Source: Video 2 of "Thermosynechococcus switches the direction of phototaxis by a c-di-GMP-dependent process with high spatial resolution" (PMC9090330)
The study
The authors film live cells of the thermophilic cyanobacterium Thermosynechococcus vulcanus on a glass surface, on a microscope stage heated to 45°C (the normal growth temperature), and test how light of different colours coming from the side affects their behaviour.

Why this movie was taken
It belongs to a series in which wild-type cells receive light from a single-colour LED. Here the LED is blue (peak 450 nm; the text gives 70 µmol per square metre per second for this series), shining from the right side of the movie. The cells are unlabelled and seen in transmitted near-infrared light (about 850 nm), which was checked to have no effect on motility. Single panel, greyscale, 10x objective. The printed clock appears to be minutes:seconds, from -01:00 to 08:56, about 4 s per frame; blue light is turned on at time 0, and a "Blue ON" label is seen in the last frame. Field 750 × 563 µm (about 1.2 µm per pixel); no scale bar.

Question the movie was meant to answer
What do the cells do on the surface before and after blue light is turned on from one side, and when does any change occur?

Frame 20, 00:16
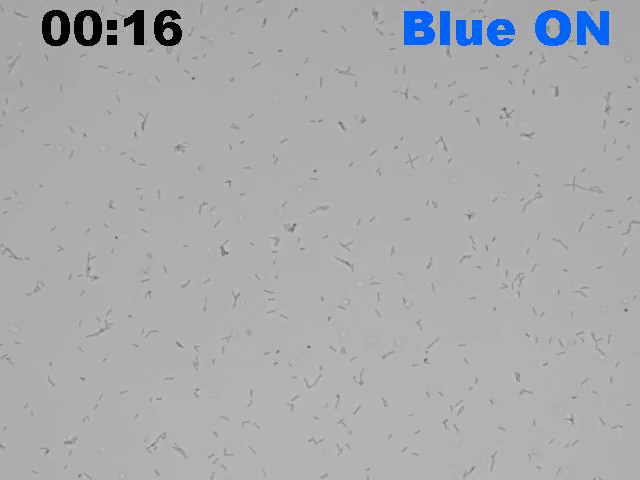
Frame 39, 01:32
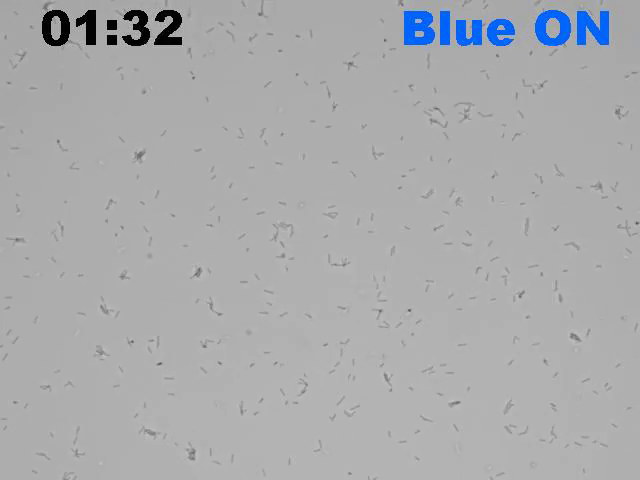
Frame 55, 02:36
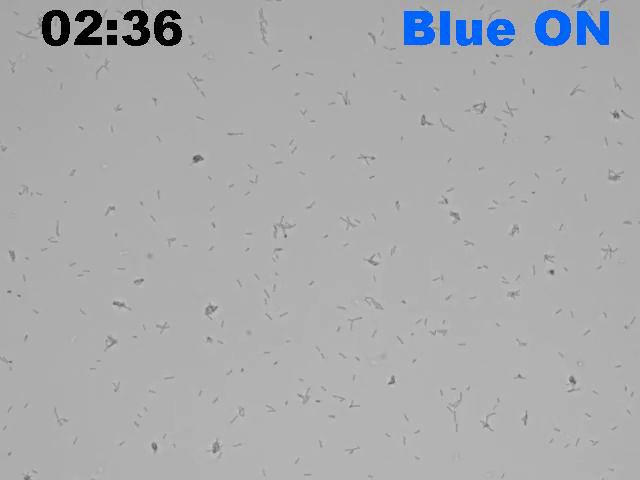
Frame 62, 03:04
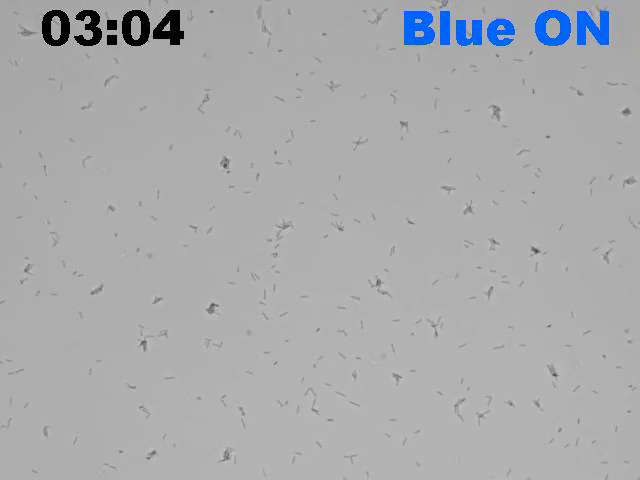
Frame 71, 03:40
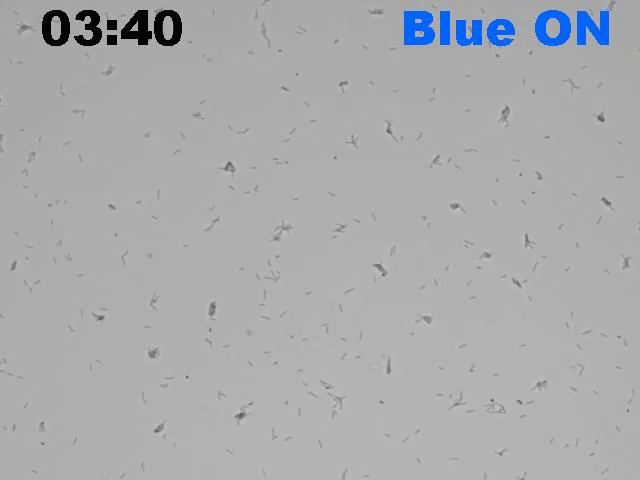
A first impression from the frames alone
Lone rods begin gathering into lasting knots within seconds of blue onset. In the dark minute the rods crawl and touch, but groups dissolve within tens of seconds and the count of lone rods and pairs stays near 370. The count falls to about 325 by 00:16 and about 140 by 07:12, as groups hold and grow. Inference: light rapidly changes how long cell-cell contacts last, probably through pili. That is much faster than the SesA/cyclic di-GMP/cellulose aggregation described over many hours. Gathering without steering suggests that light can control association and heading separately. The background mentions only behaviour and motility, not aggregation. With one onset and one dark minute, cause is not proven, and companion movies suggest the effect is not special to blue.

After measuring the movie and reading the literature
Light makes crawling bacteria clump within seconds
In one movie, crawling cyanobacteria begin gathering about eight seconds after blue light comes on and form clumps over minutes; the paper already reports this fast clumping, and similar early gathering is seen in green light and in one movie of a mutant lacking the blue-light receptor SesA.

Missing tests first: no file is dark-only, no second wild-type blue movie was available, and contact lifetime could not be measured cleanly. Timing is seen; mechanism is inferred.

In the dark minute of the blue movie the rods crawl, touch and part, and the number of separate objects stays at 392 ± 6. After blue onset the count is outside that range at 8 s, 348 at 16 s and 327 at 36 s. It rests near 320-328 until about 72 s, then falls to about 155 as dense groups build. Total darkness is nearly conserved, so cells gather rather than leave. The observation holds. But the earliest groups are not more durable than those in the dark; durability appears over minutes, when rods also nearly stop.

The count also falls after onset in 4 of 4 other pilus-bearing movies, all green, and not in the one ΔpilB movie. Three of 3 lights-off steps restore it. At 45°C the onset is 8-15 s; at 25°C it is later and on a drifting baseline. ΔpilB cells are dense and cannot crawl, so they show that working pili are needed, not that pili join cells.

One ΔsesA movie is informative. Without this blue-light enzyme that makes cyclic di-GMP, the count under green falls from 607 to 323 in 20 s, with chains of rods, and recovers within 3 min while green stays on. Early gathering under green therefore does not need SesA. Adding blue lowers the count again, 641 to 547, and holds it low until blue stops, so some sustained blue grouping is also SesA-independent. That weakens cyclic di-GMP from SesA as the whole explanation of lasting groups.

Several results speak against a neat story. Relaxation under green occurs in only 2 of 4 green movies. ΔsesA was already grouping in the dark. Part of the first on/off fall may be lost detection. Faster crawling, which rises with onset, could explain much of the early fall; only ΔsesA separates the two, with a crude speed measure.

The main claim is not new. The source paper titles this movie "Microcolony formation", says blue or red light causes fast formation of small aggregates that move randomly, and separates this from slow cellulose flocs. A 2025 review repeats the PilB link. What I did not find there is a time course, the 8 s break, or early gathering in green and ΔsesA; the paper dates aggregation under green plus blue to 1 min and steering to after 30 s. Some figures, including Fig 5, were not opened. The remainder is a modest lead from single movies.

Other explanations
1) Faster crawling raises encounters, no change in adhesion. FOR: apparent mobility rises at onset in blue, WT green, on/off and ΔsesA, and falls with grouping after lights-off in on/off; in WT green both stay high. AGAINST: in ΔsesA at 80-240 s mobility is 5.3-5.5 µm vs 4.7-4.8 in the dark while grouping is back near baseline; one movie, saturating proxy. About 40% for the first phase; not excluded. 2) SesA/c-di-GMP. AGAINST for the first phase: the strongest early fall is in ΔsesA, under green. Also AGAINST for sustained grouping: adding blue to green in ΔsesA lowers the count from 641 to 547 in 16-20 s and keeps it near 513-571 until blue stops, then 595 within 60 s, so some sustained blue grouping occurs without SesA. FOR: blue raises c-di-GMP in WT (Fig 3C); ΔsesA groups stay small. About 5% first phase, 35% late phase. 3) Slow cellulose flocculation: that assay is 48 h at 31°C; 2%. 4) Focus, detection or posture artefact: signal conserved and thresholds 6-14 agree in blue, but possible in part in on/off and 25°C; 5% for blue. LED heating not measured. 5) Aggregation unrelated to light: blue dark minute flat and 3 of 3 off steps reverse; but ΔsesA fell 673 to 597-617 in the dark; 3%.

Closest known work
PMC9090330 (opened; source) is nearest: same blue microcolonies without steering. Left as new: only a time course (break at 8 s) and the early gathering in green and ΔsesA. PMC12288463 (opened): review says PilB is important for T. vulcanus microcolony formation, citing the source; no seconds-scale onset in passages read. PMC5340875 (opened): Synechocystis speed falls 30-40% in the dark and returns with green, bias back within 100 s; same fast light control of motility, no clump count. PMC8609350 (opened): cells within a couple of cell lengths attach by pili into dynamic aggregates; cells typically begin to move after hours. PMC5871770 (opened): SesA/c-di-GMP/cellulose aggregation, 48 h at 31°C. PMC4565587 (abstract only): Neisseria pilus-driven clusters over hours, not light-triggered.

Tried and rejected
A check gave no output; rerun as a check. My "lone" fraction used too low a unit intensity, so I rely on object counts and weighted size. Nearest-neighbour speed saturates in dense fields. Group persistence mixes holding with stillness: it rises after lights-off (0.53-0.69) when cells stop, and falls in light in ΔsesA and on/off, so it cannot prove contact lifetime. A transient huddle common to all movies was rejected: WT green stays at 412-447 to 4 min with size still rising. Videos 3 and 5 had duplicated frames, removed; Video 5 times are read at 5 s per unique frame. Video 1's printed clock disagrees with its ON label; I used the label change and assumed 4 s per frame. Posture change not measured. Dark-only movie: none available.

